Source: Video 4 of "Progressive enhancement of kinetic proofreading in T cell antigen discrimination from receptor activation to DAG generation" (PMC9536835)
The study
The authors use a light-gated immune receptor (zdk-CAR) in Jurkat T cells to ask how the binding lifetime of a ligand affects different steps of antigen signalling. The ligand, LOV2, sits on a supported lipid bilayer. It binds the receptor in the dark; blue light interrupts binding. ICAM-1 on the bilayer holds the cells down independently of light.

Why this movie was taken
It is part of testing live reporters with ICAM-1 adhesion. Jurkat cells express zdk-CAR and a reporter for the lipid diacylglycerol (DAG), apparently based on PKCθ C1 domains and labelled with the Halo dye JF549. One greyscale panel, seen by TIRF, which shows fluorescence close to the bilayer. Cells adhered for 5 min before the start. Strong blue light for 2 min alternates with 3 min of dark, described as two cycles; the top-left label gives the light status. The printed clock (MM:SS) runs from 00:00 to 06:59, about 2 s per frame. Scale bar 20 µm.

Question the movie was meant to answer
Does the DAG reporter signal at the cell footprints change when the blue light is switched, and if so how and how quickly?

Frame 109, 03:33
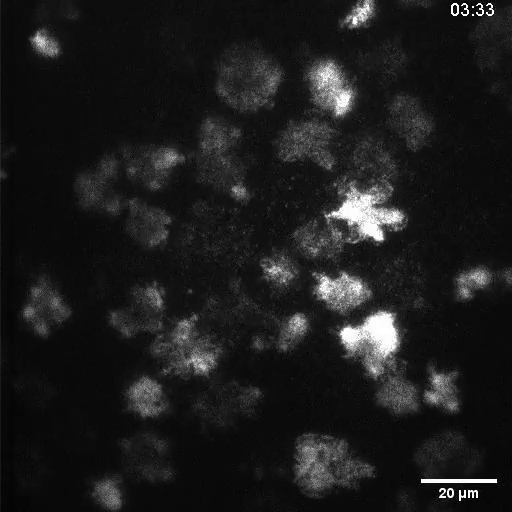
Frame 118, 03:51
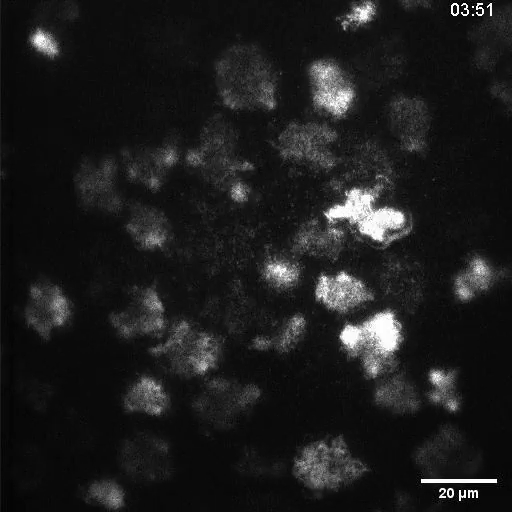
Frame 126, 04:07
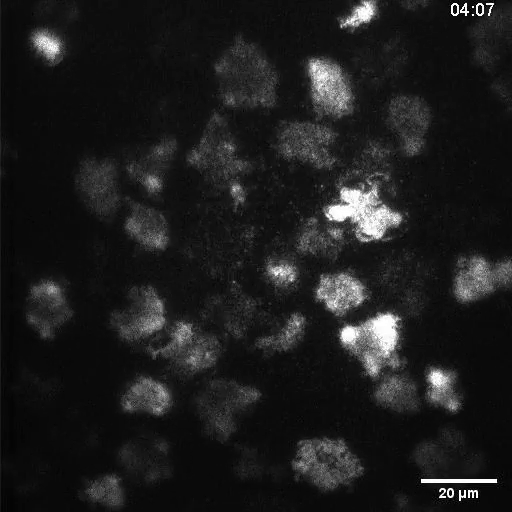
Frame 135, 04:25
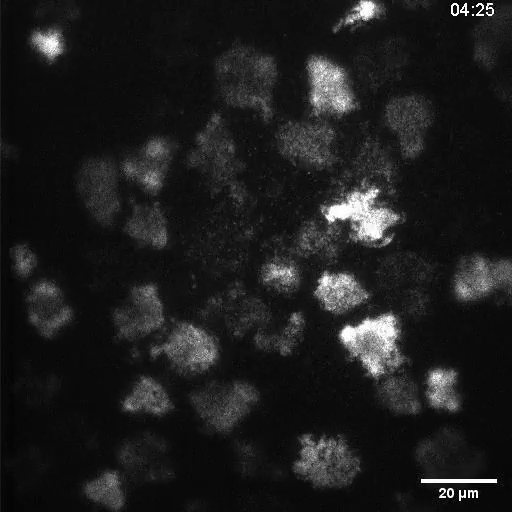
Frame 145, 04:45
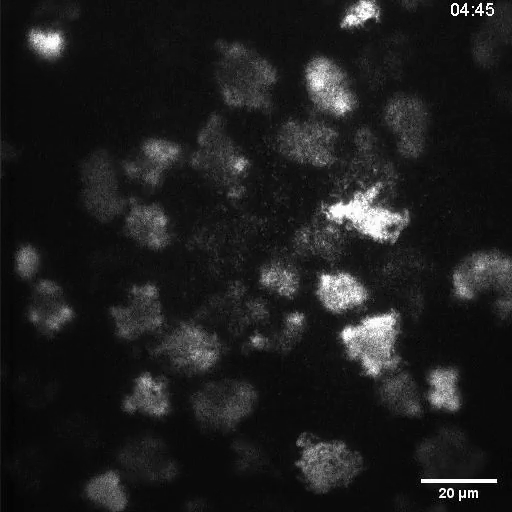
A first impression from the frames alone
Reporter foci flare and fade at lobes and edges in constant darkness, with one cell firing at different sites in turn. Seen: the field holds a plateau while foci come and go, mostly over 20-40 s. The two-lobed cell has a lower-tip focus (about 03:33-04:17), then a side focus (about 04:33-04:59) in a nearly unchanged outline. Foci favour lobes and convex edges. Known: DAG diffuses in membranes, so a sharp lasting focus needs local production, slow diffusion or extra membrane. Earlier work with this receptor described roughly diffuse DAG. Inference: PLCγ1 output may be burst-like or excitable and linked to protrusions; local ruffles pressed to the bilayer are the main rival.

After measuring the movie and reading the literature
DAG reporter flares at changing T-cell lobes
In one movie with the receptor left steadily on in the dark, patches about 3 µm wide of a reporter for the signalling lipid DAG brighten and fade within about 15-40 s at changing lobes of T cells, but whether the lipid or only the membrane's shape is changing was not tested in the same cells.

The test that would decide the cause, a membrane marker, contact image or DAG-blind reporter in the same cells, is missing from this movie. What follows separates what is seen from what is not tested.

Seen: in steady dark the field is on a plateau, yet patches about 3 µm wide flare and fade. In the two-lobed cell the lower tip rises to about five times its surroundings, peaks at 03:43 and has a half-height duration of 24 s; an upper-left lobe and an arm follow near 03:55, then a side spot at 04:42 for 22 s, while the body hardly changes. The three-lobed neighbour alternates lobes. Switching was followed in these 2 cells only. Of 100 candidate events 44 are complete, median 24 s. Drift, frame repeats and focus shifts do not explain them.

In fixed cell masks, fluctuation at this scale is higher in the dark than in the first light phase in 22 of 25 DAG cells, from a median 0.060 to 0.100. In their own movies LAT goes from 0.032 to 0.040 (16 of 22 cells) and Zap70 from 0.046 to 0.047 (5 of 12). LAT therefore rises slightly too, significantly against the second light phase (p=0.017), but stays at about half the DAG level among brighter cells. Event rates agree in direction.

Against a purely chemical reading: the outline is not constant. A bulge forms with the tip spot, and in 43 of 44 complete events the site lies deeper in the thresholded footprint at peak than about 30 s earlier. Glow from the spot explains some of that: a relative threshold shows little link. Spots favour convex sites, not the edge as such. Flares also occur in blue light, 10 and 7 events against 46. Blue light also quiets cell shape, so light dependence cannot separate lipid from geometry. I give local DAG about 50% and geometry about 40%.

Not tested: PLCγ1 as source, protrusion as cause, excitability.

The source paper's Fig 2D shows a still of a cell with bright lobes; the passages and figures opened treat DAG as a whole-cell number. The nearest paper opened, from the same group in 2019 with the same reporter, notes 'spontaneous flashes of DAG' without ligand, so transient flashes are already known in this system. What I did not find, in a limited search, is their size, duration, movement between lobes, and enrichment in the dark. This is a new case of a known kind, from one movie.

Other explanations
(1) Geometry: a ruffle, bleb or fold pressed to the glass carries more reporter, about 40%. For: 43 of 44 events with deeper local footprint, bulge at the tip, convex sites. Against: weaker fluctuation in LAT, in other cells; relative-threshold edge hardly follows the focus. Blue light also quiets cell shape, so the light dependence does not separate the two.
(2) A lobe touching down on fresh ligand gives a local receptor burst: a sub-case of the local-DAG 50%. For: growth of the tip. Against: only 2 of 44 complete events arose at a site outside the footprint before; Zap70 and LOV2 show no matching flares, in other cells.
(3) Spontaneous ligand-independent DAG flashes, as the same lab noted without LOV2; likely contributes, since light-phase flares exist. Overlaps with the 50%.
(4) Vesicles or internal membranes: about 5%.
(5) Drift, focus, bleaching, display: under 5%.

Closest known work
Nearest: PMC6488292 (opened; Tischer and Weiner 2019), same receptor and C1-Halo reporter. Its Video 4 legend reports 'spontaneous flashes of DAG' without LOV2. I read the text but did not see that video. Left as new: size, duration, and moving between lobes of one cell (2 cells here), and enrichment in the dark (22 of 25 cells). That paper otherwise calls DAG 'roughly diffuse'.
PMC7164671 (opened): fibroblast models; DAG sharply concentrated in lamellipodia, and shape alone can polarise PLC/PKC. Differs: cell type, PDGF, modelling.
PMC4355629 (not opened, listing): WASP actin foci promote PLCγ activation in T cells. PMC6499072 and PMC5126041 (not opened, listings): DAG sensors and DGK control at the synapse.

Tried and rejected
Absolute-floor blob detector: biased against dim light frames. CV with cells merged in the dark: inflated; replaced by fixed masks, which shrank the effect. Centroid-distance rank 0.26: window centred on the event, biased low. Fixed-threshold edge: inflated by glow, so no lag between protrusion and flare is claimed. Dark event rates use a fixed footprint threshold, so the counted area nearly doubles in the dark (68,889 to 126,690 px); rates are per area but include newly lit, dim margins. Not run: shot-noise null for the event detector; per-event separation of glow from true outline change; per-cell site counts beyond 2 cells. Videos 5 and 6 not opened (decay after switch-off, no DAG).

